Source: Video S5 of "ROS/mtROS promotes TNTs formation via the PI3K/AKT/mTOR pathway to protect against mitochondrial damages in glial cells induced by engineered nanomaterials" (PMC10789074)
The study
The authors expose cultured glial cells (mouse primary cortical astrocytes and the human U251 glioma line) to engineered nanomaterials (cobalt nanoparticles, titanium dioxide nanoparticles or multi-walled carbon nanotubes). They study cell damage, tunneling nanotubes (thin membrane bridges between cells) and the mitochondria.

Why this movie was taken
It is the control without nanomaterial, for comparison with matching movies of the three exposures. The caption's "physical condition" probably means physiological condition. It shows primary astrocytes from newborn C57BL/6 mice; control cells in the study received the same volume of water as solvent. Mitochondria are labelled with MitoTracker Red, displayed as yellow/orange. Single panel, live imaging on a high content screening system. The text gives one image every 15 min for 24 h; the printed clock (HH:MM) runs from 00:00 to 24:15. Scale bar 25 µm.

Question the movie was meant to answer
How do the labelled mitochondria and the astrocytes carrying them behave over about a day without nanomaterials, and does any labelled material move between cells?

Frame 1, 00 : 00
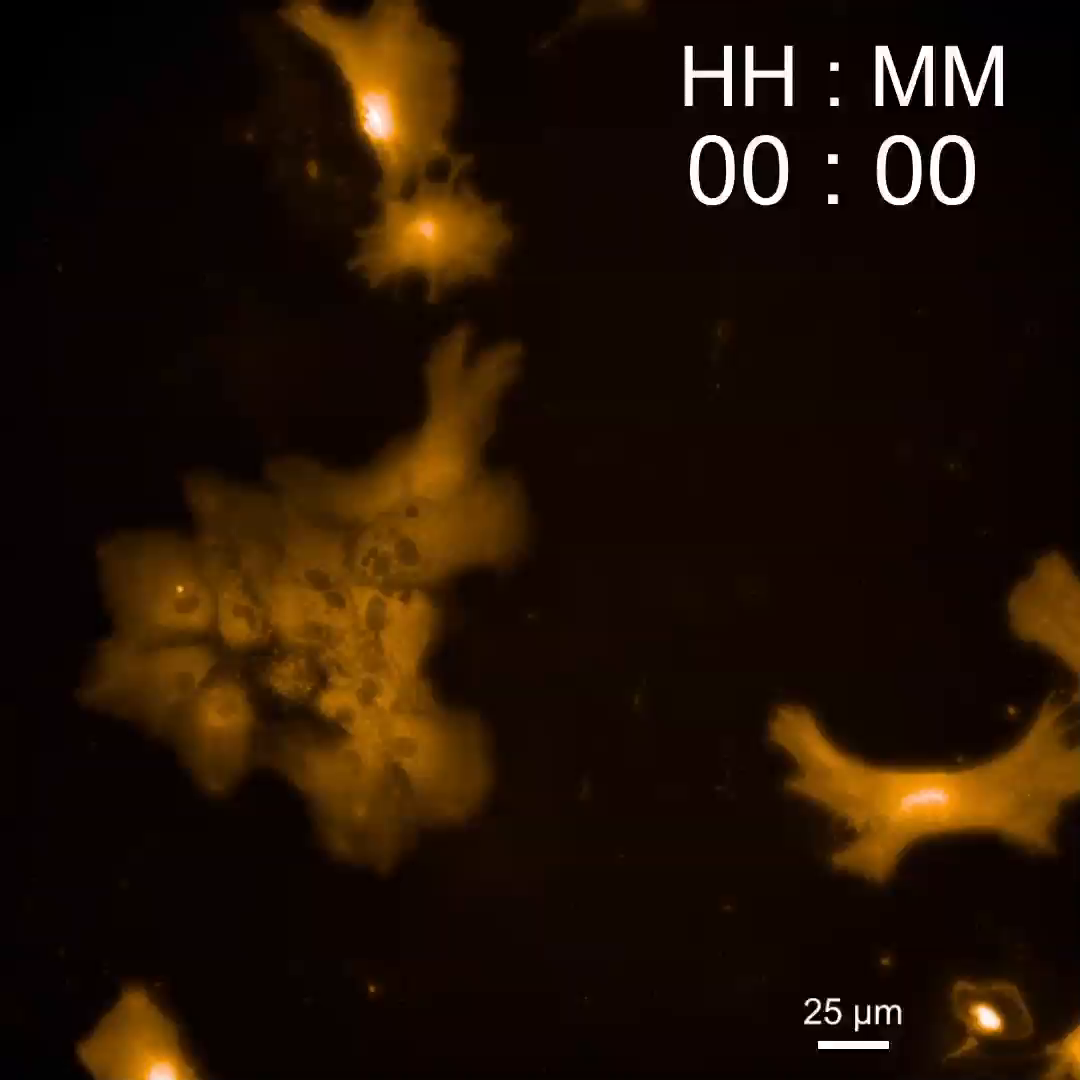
These are newborn mouse cortical astrocytes spread on a dish, and the experiment asks how they and their mitochondria behave for a day without nanomaterial. Astrocytes crawl by actin-driven protrusion, adhere to neighbours, and move mitochondria along microtubules. In other cultures, they can also pass mitochondria through tunneling nanotubes. MitoTracker Red enters mitochondria driven by their membrane potential, so labelled material appearing in a neighbour would suggest transfer, although leaked dye could mimic it.

At the start, the cells are attached and well spread, in two arrangements. Many form a cohesive island about 150 µm across, with dim bodies abutting along faint borders and broad lamellae facing open substrate. The larger dark ovals, roughly 8–10 µm, are probably nuclei excluding dye; clusters of smaller ones look more like vacuoles. The more isolated cells are brighter and polarised: one stretches between several adhesive ends, its free edges pulled into concave arcs that suggest contractile tension.

The dye fills whole cell bodies, with an intense central patch in isolated cells, probably mitochondria crowded around the nucleus. Individual mitochondria are not resolved, so some label may be cytosolic or out of focus. Short strands join the two upper cells, but whether they are nanotubes, retraction fibres or ordinary protrusions cannot be told yet.

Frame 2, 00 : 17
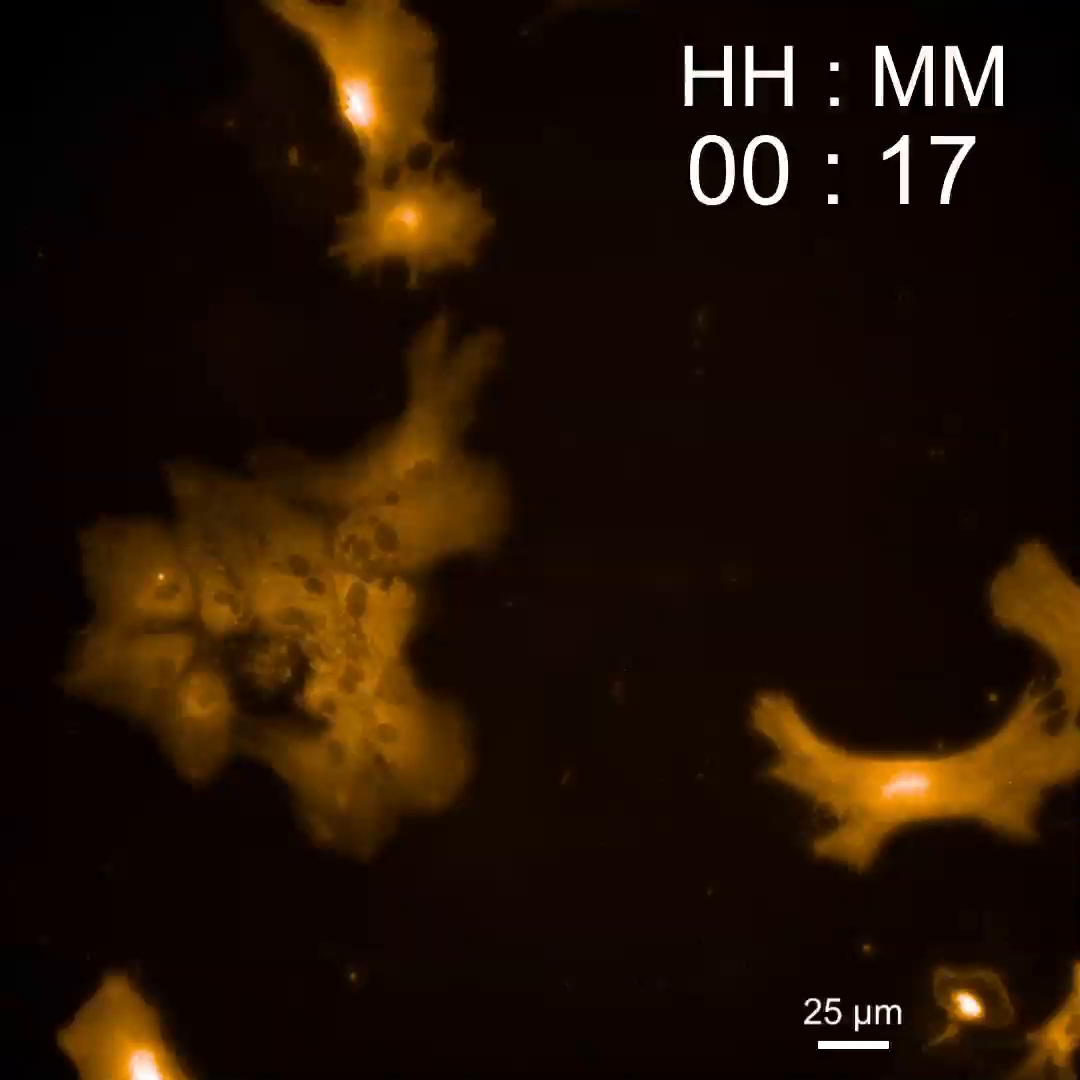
The astrocytes mostly hold their shape and adhesions over these 17 minutes. Every cell, with its bright centre, is displaced together by about 7–8 µm, so this is a shift of the field, not migration. The polarised cell keeps the same adhesive ends and concave edges, as expected if actomyosin tension is balanced by stable attachments. Its labelled centre stays compact, with no clear redistribution of mitochondria toward the ends.

The clearest possible local change is inside the island, where the granular cell looks dimmer and the dark gap beside it slightly more open. Slight retraction from its neighbours could do this, but a focus change could too.

The upper pair stays joined by short strands around small openings, and the shift brings similar bridges into view between the polarised cell and its neighbour. These broad, short links look more like contacts between lamellae or retraction fibres than nanotubes. No labelled material visibly crosses either junction.

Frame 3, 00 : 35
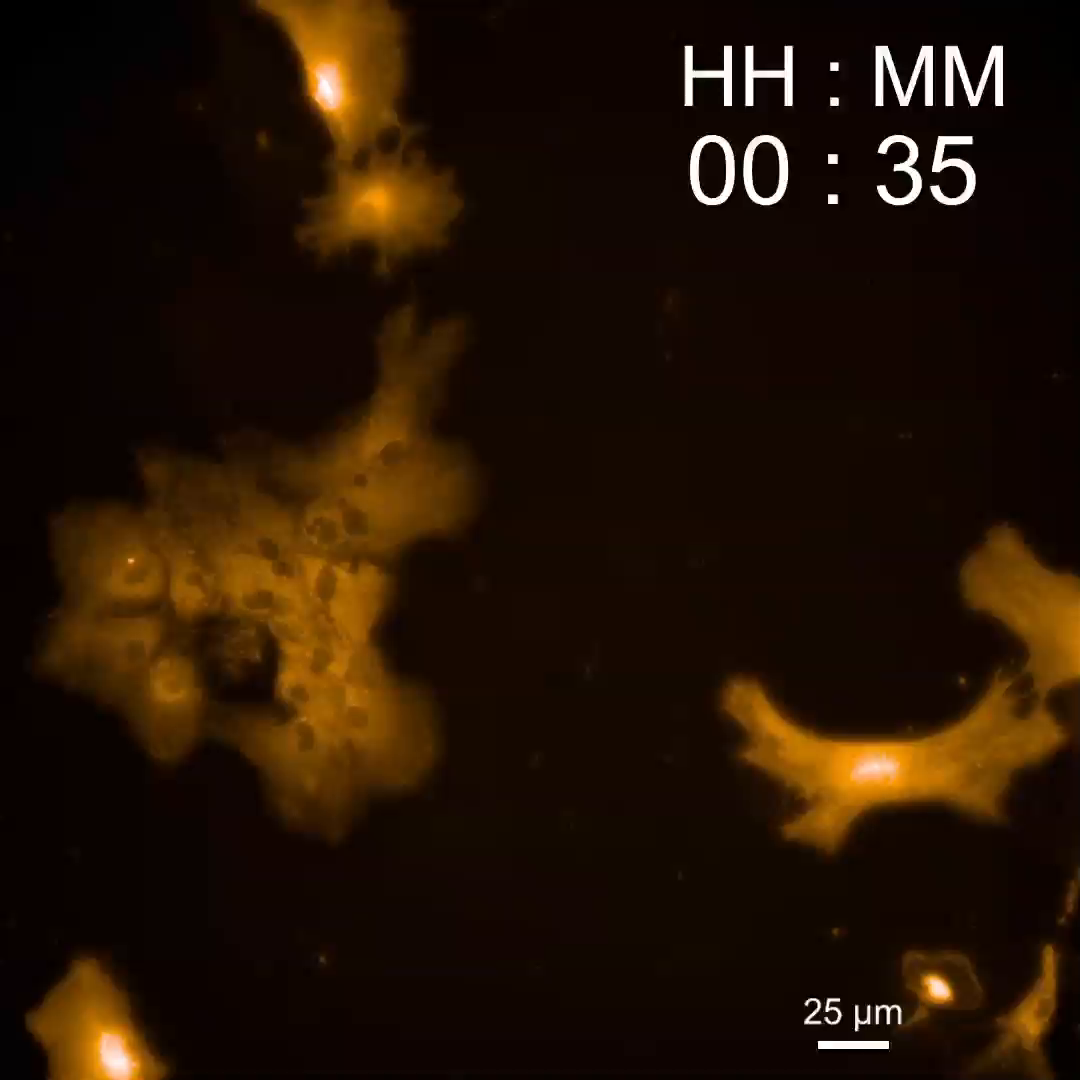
The astrocytes remain attached and viable-looking, but the interior of the island is still reorganising. All cells are displaced together by about 12–13 µm, another shift of the field. Relative to its neighbours, the granular cell dims further and the dark space around it becomes more sharply bounded. This strengthens the earlier hint of local retraction, probably through loosened adhesion and cortical contraction; rounding out of focus or loss of dye from a failing cell could look similar. Surrounding cells have not closed the space.

In the upper pair, the smaller cell's margin looks more fringed, as if lamella were withdrawing between points of adhesion and leaving retraction fibres, although new filopodia are possible. Its strands to the larger cell persist.

The polarised cell keeps its concave edges and compact perinuclear MitoTracker signal, so tension and mitochondrial position appear stable. Its short links to the neighbour also persist, with no labelled material visibly crossing.

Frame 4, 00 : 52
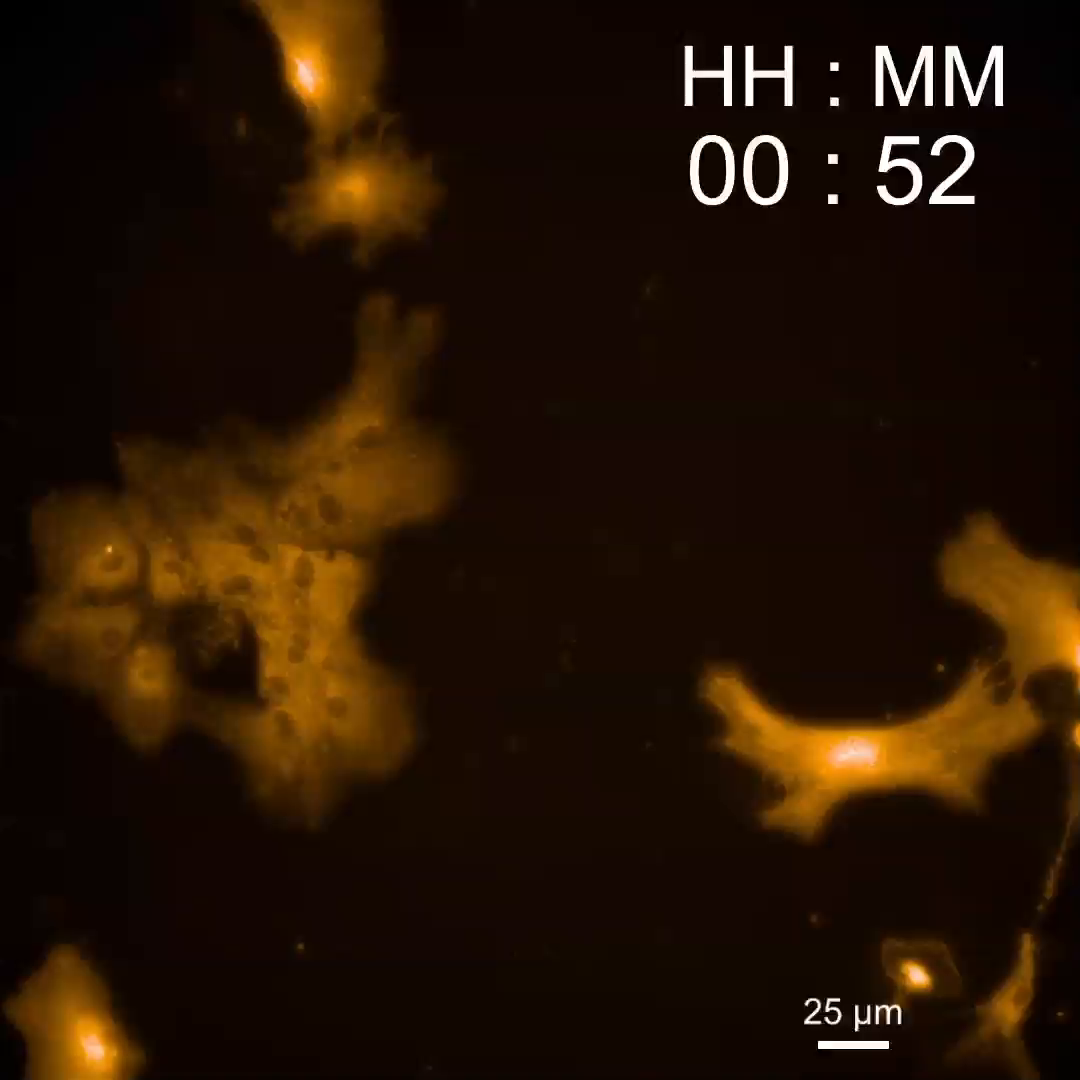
The astrocytes hold their shape and mitochondrial layout over these 17 minutes; all cells are displaced together by about 9 µm, again a field shift. That shift brings more of a thin, beaded process into view. It rises from the slender cell near the small bright one toward the polarised cell's neighbour, over roughly 70 µm. It is the best candidate so far for a nanotube-like bridge, but part of it was already visible, so it did not form now. Its far end is at the edge of view, and a drawn-out process or retraction fibre remains possible. The labelled beads could be mitochondria or membrane swellings, and their movement cannot be judged yet.

In the island, the gap around the granular cell persists and may be slightly wider, with only faint granules left, so its neighbours have not spread into it. The polarised cell keeps its tensed edges, compact perinuclear MitoTracker signal and short links to its neighbour. No label visibly enters another cell.

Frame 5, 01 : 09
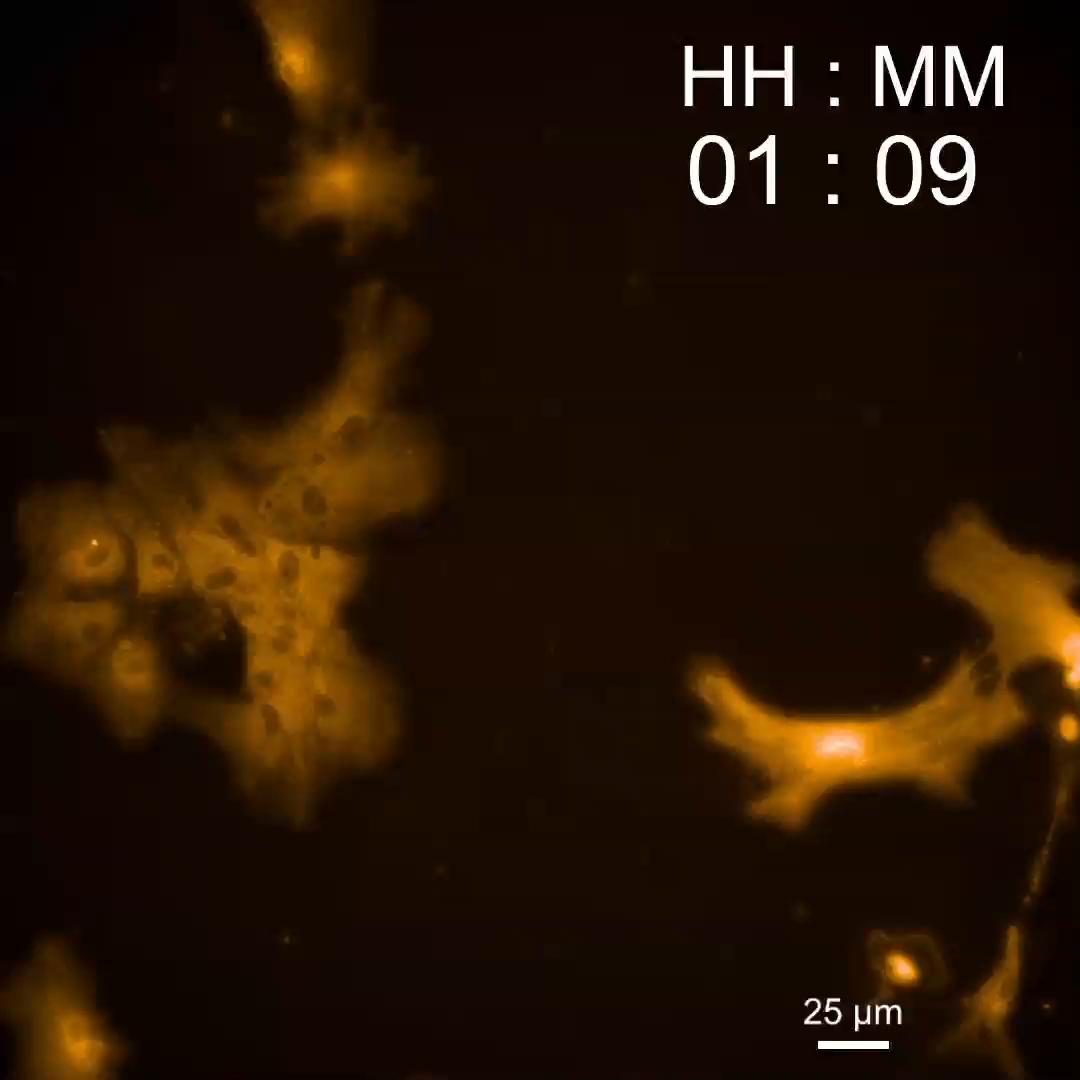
Two astrocytes lose MitoTracker signal abruptly while others hold theirs, so the change belongs to individual cells. The signal around the centre of the larger upper cell falls by nearly half, and that of the lower-left cell by about half, within these 17 minutes; the polarised cell and the island barely change. The larger cell's nuclear outline becomes clearer as it dims, which argues against defocus. Dye escaping from its mitochondria or from the cell is likelier, and depolarisation in these two cells cannot be excluded.

Otherwise the astrocytes keep their shape and contacts; all cells are displaced together by about 6 µm, again a field shift. It exposes more of the beaded process, whose upper end now appears to meet a compact, strongly labelled oval body, roughly 6 by 9 µm, just below the neighbour's bright centre. The process may therefore not reach the neighbour directly. The body could be a small rounded cell or a swelling packed with mitochondria, so a drawn-out cell process is now as plausible as a nanotube. Its beads cannot be matched between images this far apart, so transport along it is unproven.

The polarised cell keeps its compact perinuclear signal, tensed edges and short links to its neighbour. The gap in the island remains unfilled, and no label visibly enters another cell.

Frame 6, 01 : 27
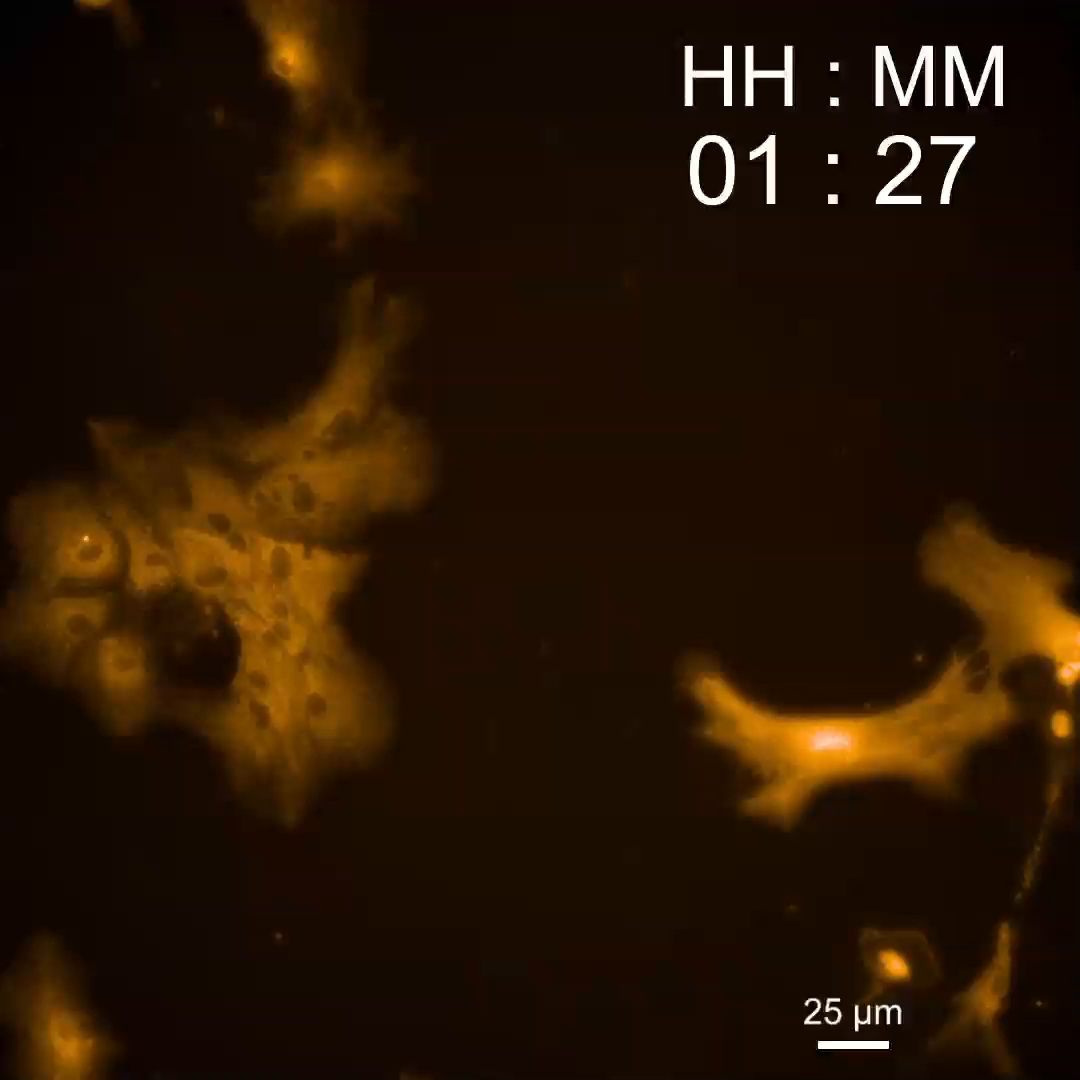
The astrocytes keep their attachments and overall layout; all are displaced together by about 4 µm, a smaller field shift. The main local change is again in the island, where the gap takes on a rounder outline and the granular cell beside it fades further. A smooth, arched rim would fit neighbours pulling against one another around a cell-free space, rather than crawling in to close it, although a dim, rounded cell could still occupy it out of focus. Boundaries between several island cells also look darker, from slight separation at their contacts or better focus there.

The polarised cell's tensed edges, perinuclear MitoTracker signal and junctional openings persist. The shift exposes a second bright body beside its neighbour, with a faint thread toward the labelled oval. The beaded process remains, but a short unlabelled break separates its lower end from the slender cell, as in the previous frame, so continuity is unproven. No label visibly enters another cell.

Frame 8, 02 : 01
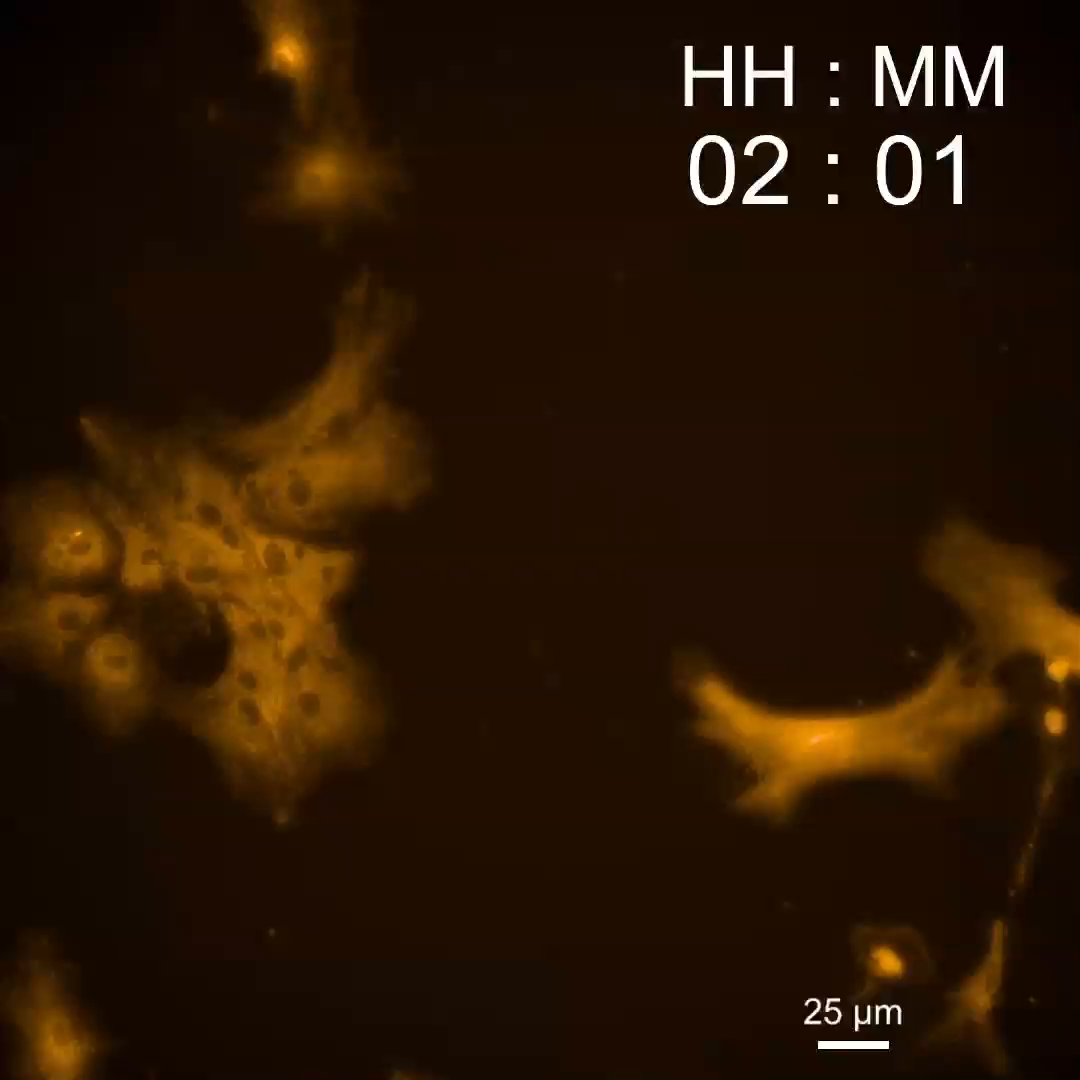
The polarised astrocyte keeps its tensed, concave edges and adhesive ends while its perinuclear MitoTracker signal shrinks from a broad intense patch to a thin streak. Its whole-cell signal falls by about 15%, with no matching rise at its ends or in its neighbour, so this does not look like mitochondrial export. The upper cells also dim, but the island does not, so bleaching acting equally on all cells cannot explain it. Small bodies and particles beside the polarised cell keep their outlines, which weakens a focus change. Uneven loss of dye, with or without depolarisation, is likelier, and it reaches this cell after the larger upper and lower-left cells had lost theirs.

In the island, cells on its outer side look rounder, with clearer dark borders and labelled rings around their nuclei. Their contacts are probably loosening under cortical tension, though sharper focus could exaggerate this. The central gap keeps its smooth rim and neither closes nor clearly widens, which fits a balance of pulling forces.

The links beside the polarised cell blur but persist. The beaded process and its lower break are unchanged, and no label visibly enters another cell. A shared displacement of 3–4 µm is field shift.

